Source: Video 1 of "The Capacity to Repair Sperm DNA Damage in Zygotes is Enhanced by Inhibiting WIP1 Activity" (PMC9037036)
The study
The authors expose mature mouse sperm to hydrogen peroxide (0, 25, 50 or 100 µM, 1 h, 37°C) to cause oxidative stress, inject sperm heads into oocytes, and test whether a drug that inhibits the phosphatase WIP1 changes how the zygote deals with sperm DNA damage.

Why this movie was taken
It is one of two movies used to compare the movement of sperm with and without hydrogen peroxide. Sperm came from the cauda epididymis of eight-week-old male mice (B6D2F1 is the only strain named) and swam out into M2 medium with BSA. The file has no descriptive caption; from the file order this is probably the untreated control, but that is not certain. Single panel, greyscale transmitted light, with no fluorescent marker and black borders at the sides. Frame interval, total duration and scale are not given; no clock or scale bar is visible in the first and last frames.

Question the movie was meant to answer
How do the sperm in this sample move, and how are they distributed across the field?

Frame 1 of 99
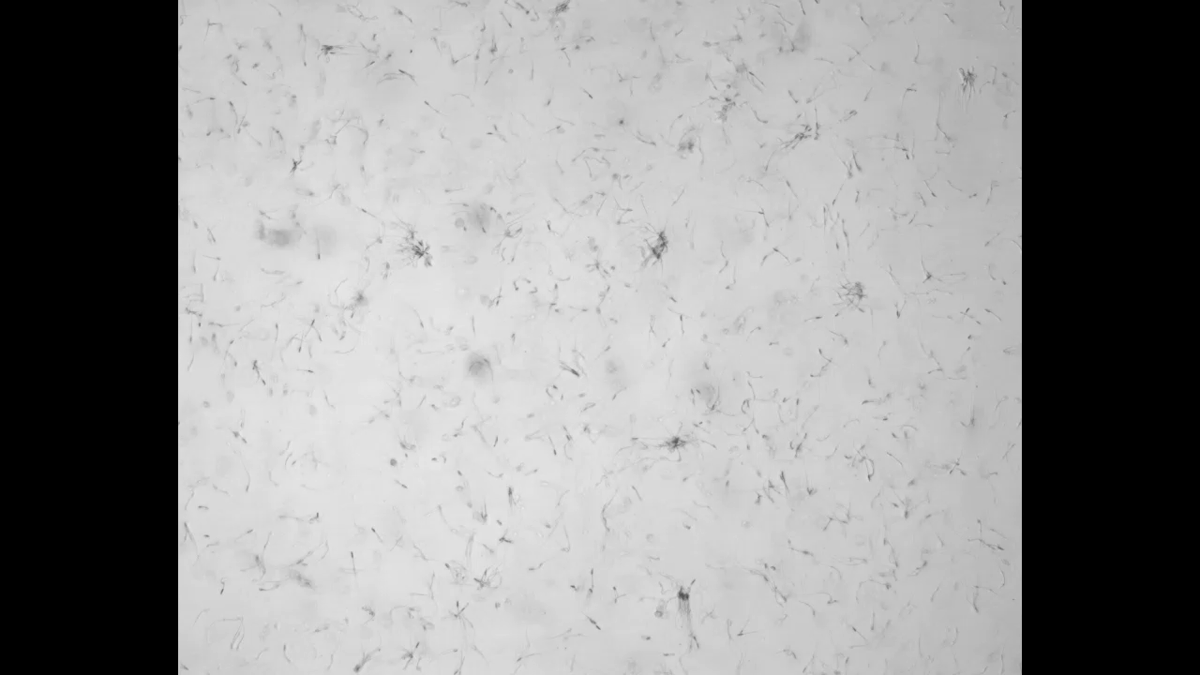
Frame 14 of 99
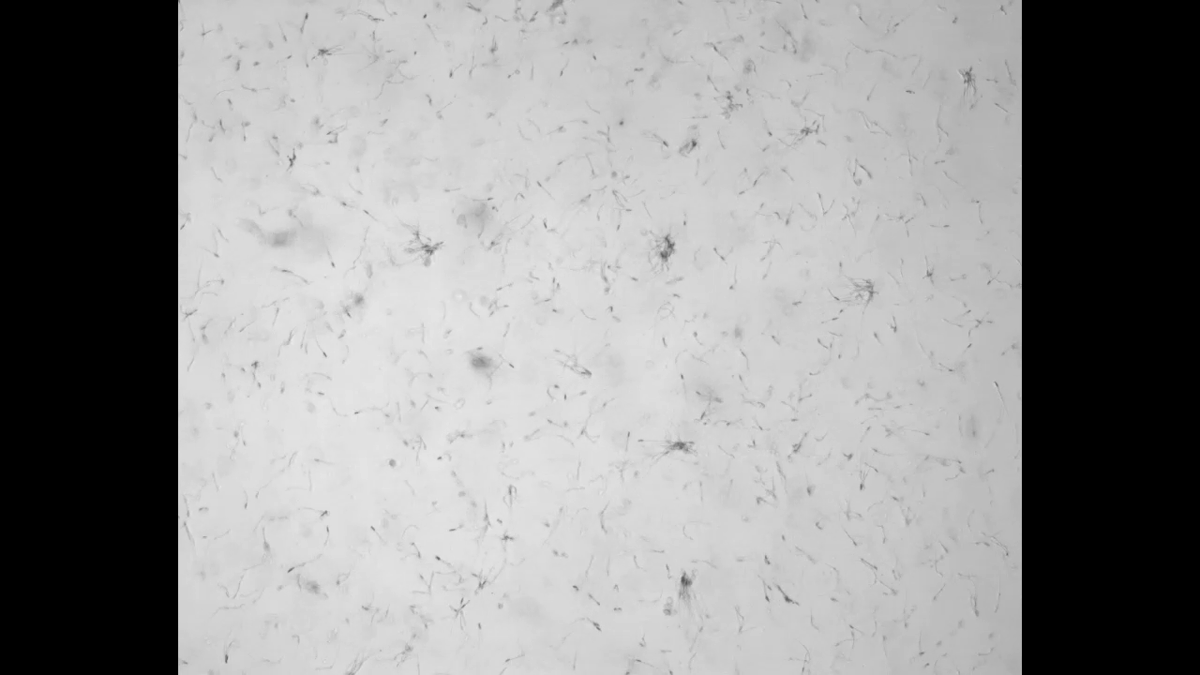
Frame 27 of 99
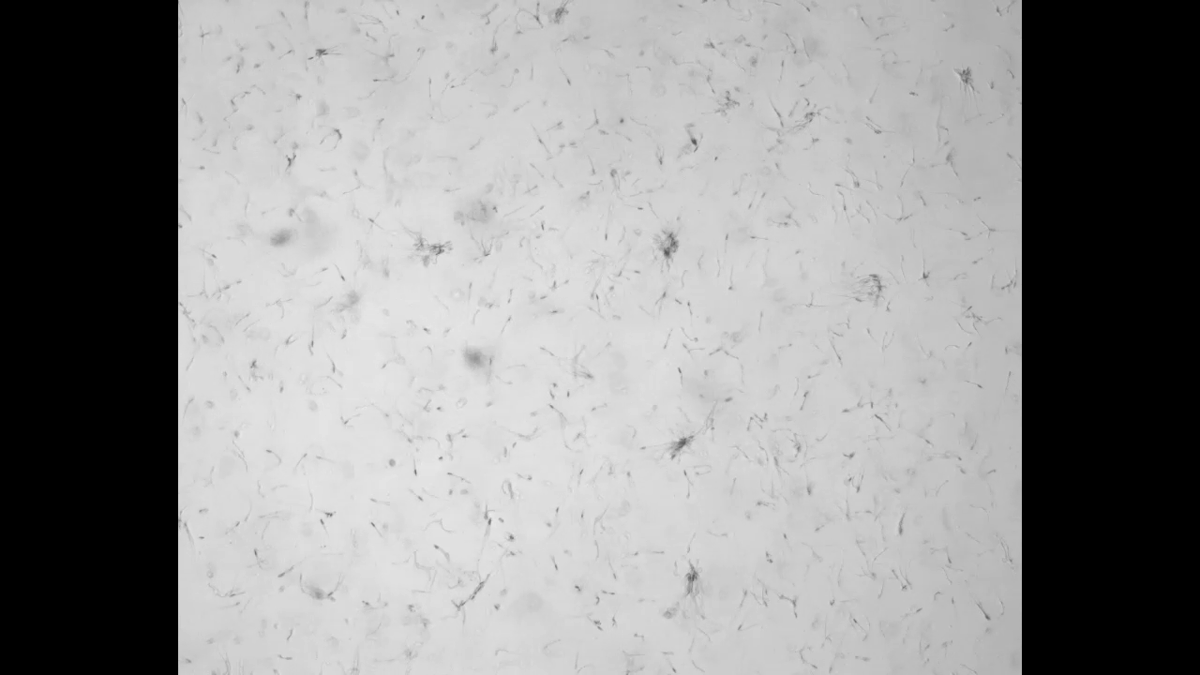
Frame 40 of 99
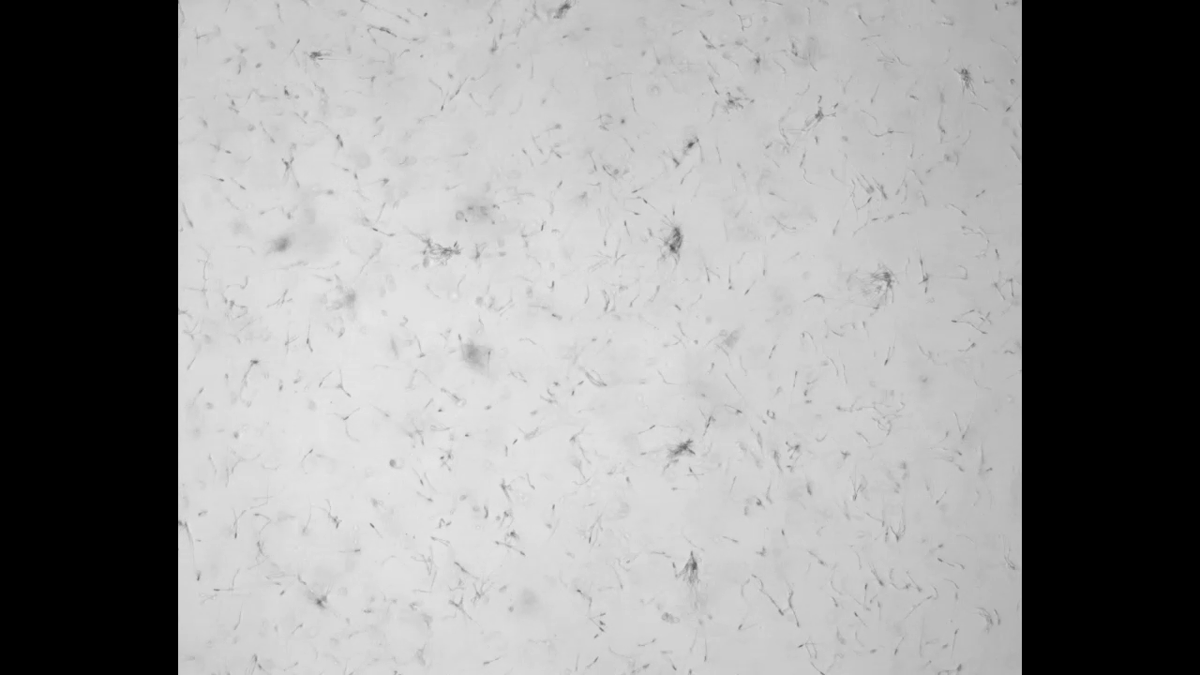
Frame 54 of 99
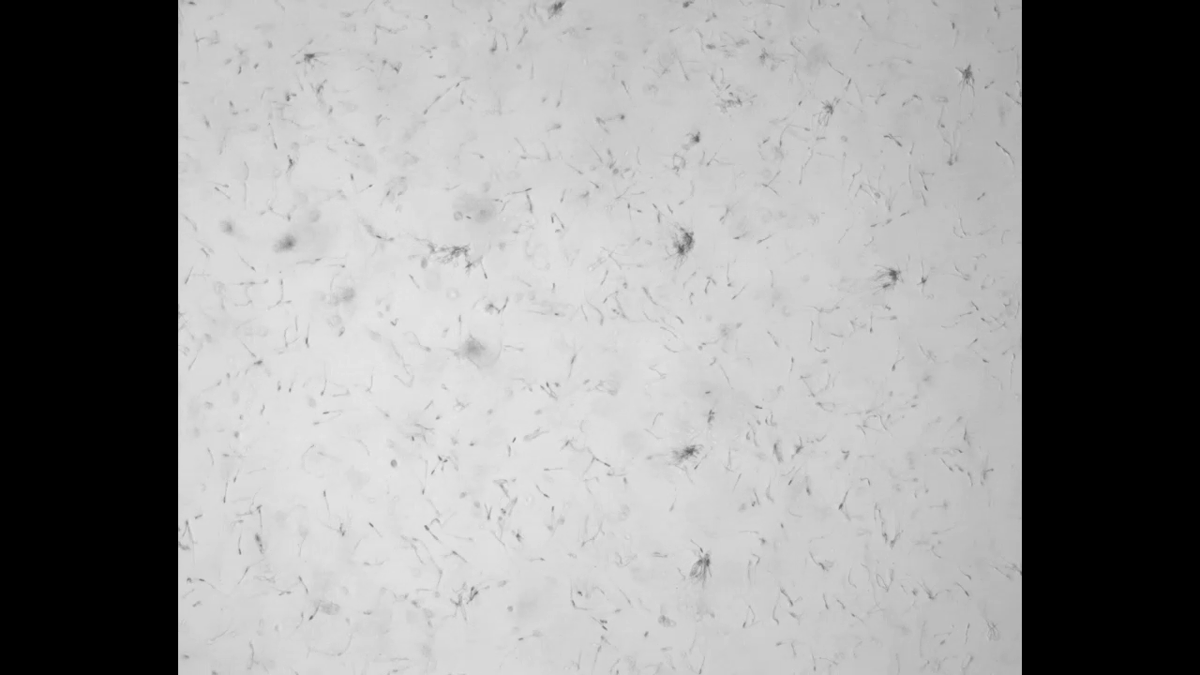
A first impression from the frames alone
Agglutinates mostly head one way while some passive-looking bodies drift the other way: possible upstream orientation of clusters. Seen: the central, left-of-centre, right-hand, upper-right, bottom and lower-middle clusters all end further right, and only an upper-left one goes left. Free swimmers show no shared heading. A pale ring-like body below the left-of-centre cluster slides slightly left over roughly the first half, the oval body beside that cluster later shifts left and down, and the blurred clump goes up and slightly left. The notes explain each cluster by its own thrust but leave the shared direction unexplained. Known: mouse sperm can turn to swim against flow (rheotaxis). Inference: a very weak leftward flow could orient slow agglutinates upstream while fast swimmers show no obvious bias. Alternatives are chance with seven clusters, depth-dependent recirculation, or tails pumping fluid backward past nearby bodies.

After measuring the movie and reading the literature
Sperm clumps drift rightward, but no opposing current
In one dish of probably untreated mouse sperm, six of seven in-focus clumps crawled rightwards, mostly heads first, but the loose bodies around them drifted in mixed directions rather than leftwards, so there is no sign that the clumps were steering against a current.

What this movie cannot give comes first: there is one motile field, no tracer beads and no known flow, so why clusters head one way is untested. The only other movie is immotile.

Mouse sperm often stick together by their heads. Here, in what is probably the untreated sample, such agglutinates lie among hundreds of single swimmers. The first reader saw most end further right while some passive bodies went left, and proposed that clusters turned upstream.

The cluster half holds for the clusters named. Six of seven go right by 13 to 61 pixels and one goes left. By eye, heads lead and tails trail in six of the seven, including the left-going one; a cruder automatic measure agreed in six of nine. In the immotile movie two of two large clumps moved about two pixels. Swimming by their own tails is therefore the likely cause, as an inference.

The shared heading is weak. It gives p=0.054 for the reader's seven and p=0.018 for nine, but I chose the two extra by eye. Counting all sixteen large clumps, ten go right and the alignment is not significant (p=0.15), though some of these are stuck or blurred.

The passive half fails. Of twenty-three curated round or oval bodies ten go left and nine right, with mean horizontal motion -1.1 +/- 1.6 pixels. Nine of them far from the nine clusters go slightly right and up. The reader's left-going bodies exist but were a selected few. Progressive single swimmers away from clusters show no shared heading (22 of 42 right), and the tracker does recover an imposed drift. A looser filter leaves a borderline right-and-up hint (p=0.058). A current at a depth without tracers is not excluded.

Might tails push fluid past nearby bodies? The evidence is mixed. A summed flow model fits no better than randomised cluster axes (p=0.23), and two of four bodies behind clusters did not go back. The other two did, four of five ahead went forward, and the rank correlation over fourteen bodies is 0.70. It remains a lead.

The paper plots loss of aggregation and motility with peroxide, not how clusters move. Clusters whose speed depends on how thrusts add are known in Peromyscus, and rheotactic bundles in chickens under imposed flow. What remains is ordinary self-propelled agglutination with a marginal, probably chance, heading. Beads in a sealed chamber across many fields would settle it.

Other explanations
1) Weak leftward flow with upstream orientation. For: 6 of 7 (8 of 9) clusters right. Against: 10 left / 9 right of 23 bodies, 9 far bodies slightly right and up; 22 of 42 progressive swimmers right. A current at a depth without tracers is not excluded. About 5%.
2) Bulk flow carrying the clusters right or up. For: far bodies (+1.6,-4.3); 14 up / 7 down of 23; loose swimmer filter hints right and up, p=0.058. Against: seven of nine clusters move over 30 px, stuck bodies and some clumps do not, one goes left. Could add a few px. About 5% as main cause.
3) Fluid pushed by tails, as a cause of the nearby bodies' motion only. Came out mixed. Against: summed pusher model correlation only 0.30, and p=0.23 when cluster axes are randomised; two of four bodies behind a cluster (cos < -0.8) did not go back (-0.2, +2.6 px); the oval was placed by eye; contact or towing not excluded. For: the other two went back (-11.9, -17.7); four bodies ahead (cos > 0.9 in 3, 0.71 in one) went forward (+14, +12, +7, +4), one (0.75) did not move; rank correlation 0.70, p=0.005, n=14; shuffling bodies p=0.009. About 45%.
4) Stage drift or splice: excluded as the cause by stuck references.

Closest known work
Nearest: PMC4123693 (passages read), Peromyscus aggregates: asymmetric ones move fast and straight, star-shaped ones slowly because thrusts cancel. Same: head-to-head clusters with net thrust. Differs: another genus; no shared heading or tracers. Left as new: only a marginal shared heading.
PMC9338266 (passages read): chicken bundles in a 33 um/s flow, about 85% of bundles vs 53% of single sperm rheotactic; closest precedent for the proposed idea, but with known flow and a bird.
PMC4031982 (passages read): human and bull sperm swim upstream in controlled shear; no clusters.
PMC11584178 (passages read): linked house-mouse sperm rare (3 cases), not faster than singles; unidirectional clusters at the uterine wall.
PMC7463926 (passages read): bovine head-to-head agglutination; no heading result found.
PMC9535079 (abstract only): bull clusters in viscoelastic fluid.

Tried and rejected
- Centroid tracking failed on two small bodies: the ring seed jumped to other sperm and the oval was captured by its neighbour cluster; its template track stuck, so it was read by eye.
- A first passive set of 28 had mean (+2.7,-6.1); the mistracked oval and five doubtful or sperm-merged tracks were removed and the oval re-entered by hand, leaving 23. This curation was not blinded.
- Whole-field patch tracking (367 tracks, mean +2.8,-2.1) mixes cells, tails and clusters; not used as flow.
- A loose swimmer filter gave R=0.20, p=0.01 for 117 tracks; away from clusters p=0.058; progressive filters p=0.6-0.7.
- Video2's small drift cannot be assigned to fluid rather than warp or stage.
- After the first draft I measured Video2's clumps, all 16 clumps and leave-one-out; the 16-clump test went against a shared heading.

